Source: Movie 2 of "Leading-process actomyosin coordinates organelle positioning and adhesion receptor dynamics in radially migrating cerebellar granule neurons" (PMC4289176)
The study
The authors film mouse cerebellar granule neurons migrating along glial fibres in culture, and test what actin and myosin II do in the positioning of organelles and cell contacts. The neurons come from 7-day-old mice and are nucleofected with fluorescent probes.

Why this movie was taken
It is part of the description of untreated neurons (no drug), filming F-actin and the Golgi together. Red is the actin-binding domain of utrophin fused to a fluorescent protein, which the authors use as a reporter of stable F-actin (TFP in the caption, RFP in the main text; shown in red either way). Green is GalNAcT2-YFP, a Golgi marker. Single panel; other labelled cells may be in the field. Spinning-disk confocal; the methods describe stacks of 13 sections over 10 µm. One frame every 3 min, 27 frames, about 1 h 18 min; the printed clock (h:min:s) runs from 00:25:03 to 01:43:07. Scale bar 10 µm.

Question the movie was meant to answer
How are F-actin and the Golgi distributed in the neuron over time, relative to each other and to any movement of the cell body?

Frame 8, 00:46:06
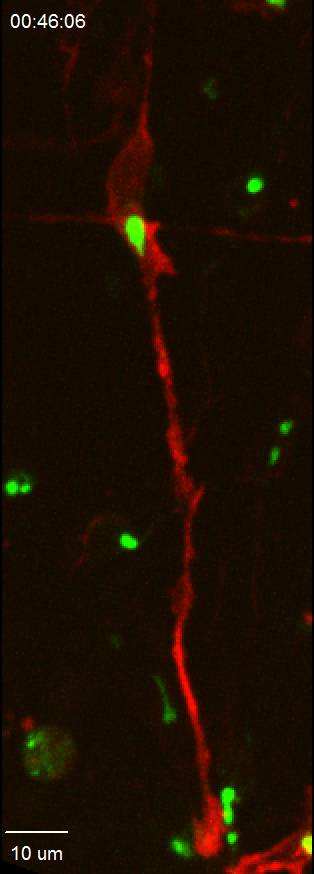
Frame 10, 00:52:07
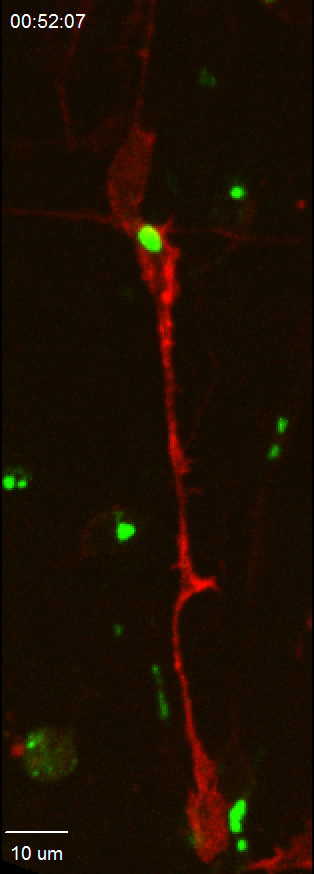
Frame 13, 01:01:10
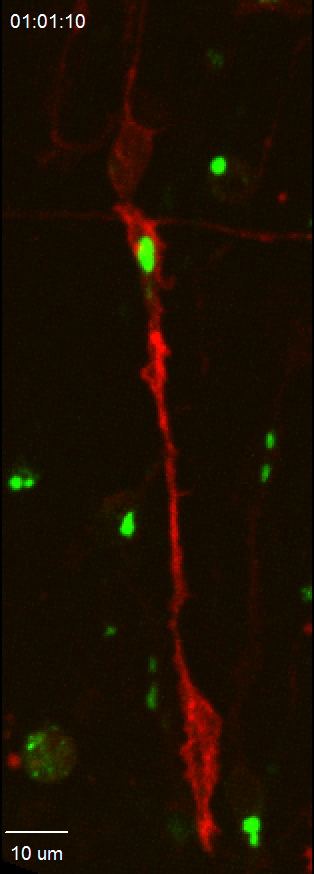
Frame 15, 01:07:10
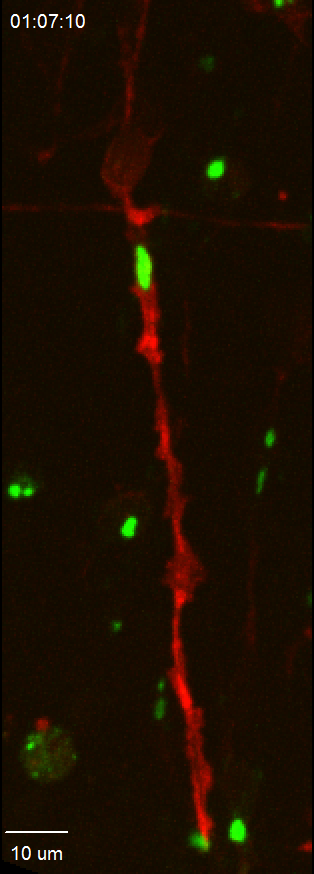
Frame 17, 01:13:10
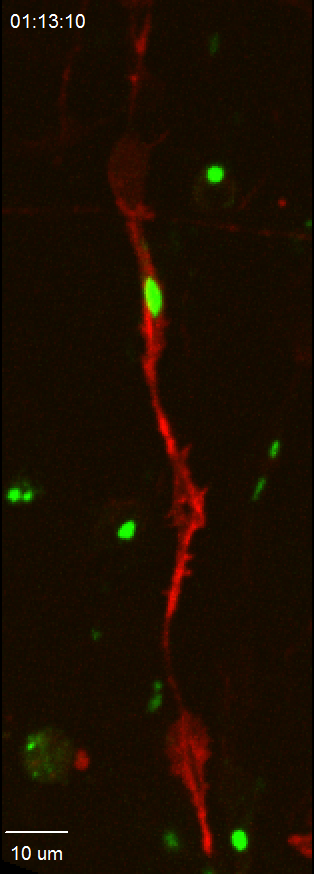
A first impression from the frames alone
A stationary F-actin web sits at the crossing process while the Golgi, and later the nucleus, pass through it. Seen: F-actin lies beside the Golgi at the crossing in frames 7-11. It is a triangular web just behind the Golgi in frame 12, a compact patch in the neck ahead of the nucleus in frames 14-17, small spurs at the waist in frames 18-20, and an attachment at the rear of the soma in frames 22-23. It hardly moves while the organelles travel past, and spurs follow the crossing process. Inference: much of the 'F-actin behind the Golgi', 'in the neck' and 'at the rear' may be one contact fixed in space, not an actin pool carried with the organelles. It could be an adhesion, a cortical ring or a clamp that lets the compliant Golgi through and delays the nucleus. This would change how actin position relative to organelles is read. Part of the signal may belong to the crossing process itself.

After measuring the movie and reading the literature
Actin stays at a fibre crossing during migration
In one filmed young cerebellar neuron, a changing patch of actin stayed where a thin fibre crosses its path while the Golgi, and later the cell body, moved past that point; what holds it there was not tested.

The tests that would establish a mechanism are missing: no adhesion probe, no second actin colour, no depth, no cutting of the fibre, and a single crossing in a single neuron. The result is therefore a location, not a cause.

A thin labelled process, probably a neurite of another cell, crosses this migrating granule neuron. Measured relative to it, the neuron has a narrow F-actin peak about half a micrometre ahead of it in 16 of 16 frames from 3 to 18. The telling part is frames 12-18, when the Golgi is already 3.5-14 um further on and the peak has stayed (7 of 7 frames). Aligning frames on the process gives a stronger peak than aligning on the Golgi (79 against 54), and random shifts never match it.

Several measurements limit this. Before frame 9 the Golgi is at the process, so fixed and carried actin look alike. In frames 7-11 the peak moves forward with the Golgi by nearly 2 um before falling back. In frames 19-23 the crossing is no better than another site. It is a local peak rather than the brightest part of the neuron. The shape changes from web to knob to spurs. The process itself shifts in the image.

Overlap of two red cells is unlikely: the process alone reads 14-53 and the crossing 131-229 until frame 16. After the soma leaves there is no consistent excess. I favour a transient adhesion with actin mostly in the neuron, at about 0.55. Actin belonging to the crossing process, or neck spurs that happen to lie there, remain open.

The clamp idea is not supported. Movie 3 has a long Golgi-first gap and a parked soma with no visible crossing, and Golgi-first movement is the authors' normal cycle. Movie 3 also has a neck spur that the soma passes, so a crossing may not be needed; its F-actin mainly advances with the Golgi. None of the five other movies offers a comparable crossing.

For this movie the paper reports only proximal enrichment, and Figure 1C does not mark the crossing. In other cells it reports the soma sliding past JAM-C and Cadm3 adhesions. What is left as new is one case at a transverse fibre, seen through F-actin, passed by the Golgi as well. The intensity-plot movies, Additional files 4 and 5, were not available to check.

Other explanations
1. Ordinary neck spurs or cortical actin that happen to lie there, 0.17. For: spurs occur along the whole leading process; 1 of 5 other movies has a neck spur that the soma passes without a visible crossing. Against: position follows the process better than the shuffle null or Golgi alignment.
2. Actin of the crossing process, enriched by contact, 0.15. For: the knob in frames 16 and 18 lies on the process and a bead sits on it beside the neuron in frames 3-4; signal along the process just right of the neuron's axis reaches 69-149 in frames 10-16, and its owner cannot be assigned. Against: webs continuous with the neuron's cortex.
3. Overlap of two red cells in projection, 0.08. Against: the process contributes about 14-53 against up to 229, and the web has its own shape.
4. Passive obstacle that indents the neuron and concentrates its cortex, 0.05 as sole cause; can coexist with adhesion. For: the waist measured 1.3 um ahead of the crossing is 2.5-4.9 um in frames 15-19. Against: actin extends out along the process.

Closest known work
Nearest, opened: PMC4289176 (the source paper). Same: adhesions in F-actin-rich leading process that the soma passes and leaves behind. What is left as new: one case where the site coincides with a transverse fibre, is seen through F-actin, and is passed by the Golgi too.
PMC5331215 (opened by keyword): proximal leading-process F-actin and JAM-C puncta suggested as contact points for force in these neurons; no fixed actin at a crossing fibre in the passages read.
PMC7490296 (review, opened by keyword): myosin-dependent contraction centre in the proximal leading process and reduced adhesion at the cell body during somal movement; no crossing fibre in the passages read.
Not opened, search abstract only: PMC2766073 (Cadherin-2 in granule cell chain migration), PMC4920171 (cadherin 2/4 in nucleokinesis).
Nine searches found no report of F-actin held at a transverse neurite while organelles pass; they cover openly licensed titles and abstracts only.

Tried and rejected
Width kymograph at the crossing: the process itself widens the outline. Kink of the process: zero by construction. Stray red dot as absolute reference: moves too much. Automated soma edge near the crossing: unusable because those rows were masked, so soma passage is read by eye. Movies 13, 21, 25, 27: viewed only, no comparable crossing. Movie 3 kymograph: neck stripes, and F-actin that mainly advances with the Golgi, unlike the reading here; its spur was not tracked. Adhesion channel of Movies 21, 25 and 27: not measured. No tool calls remained for further tests at this check.

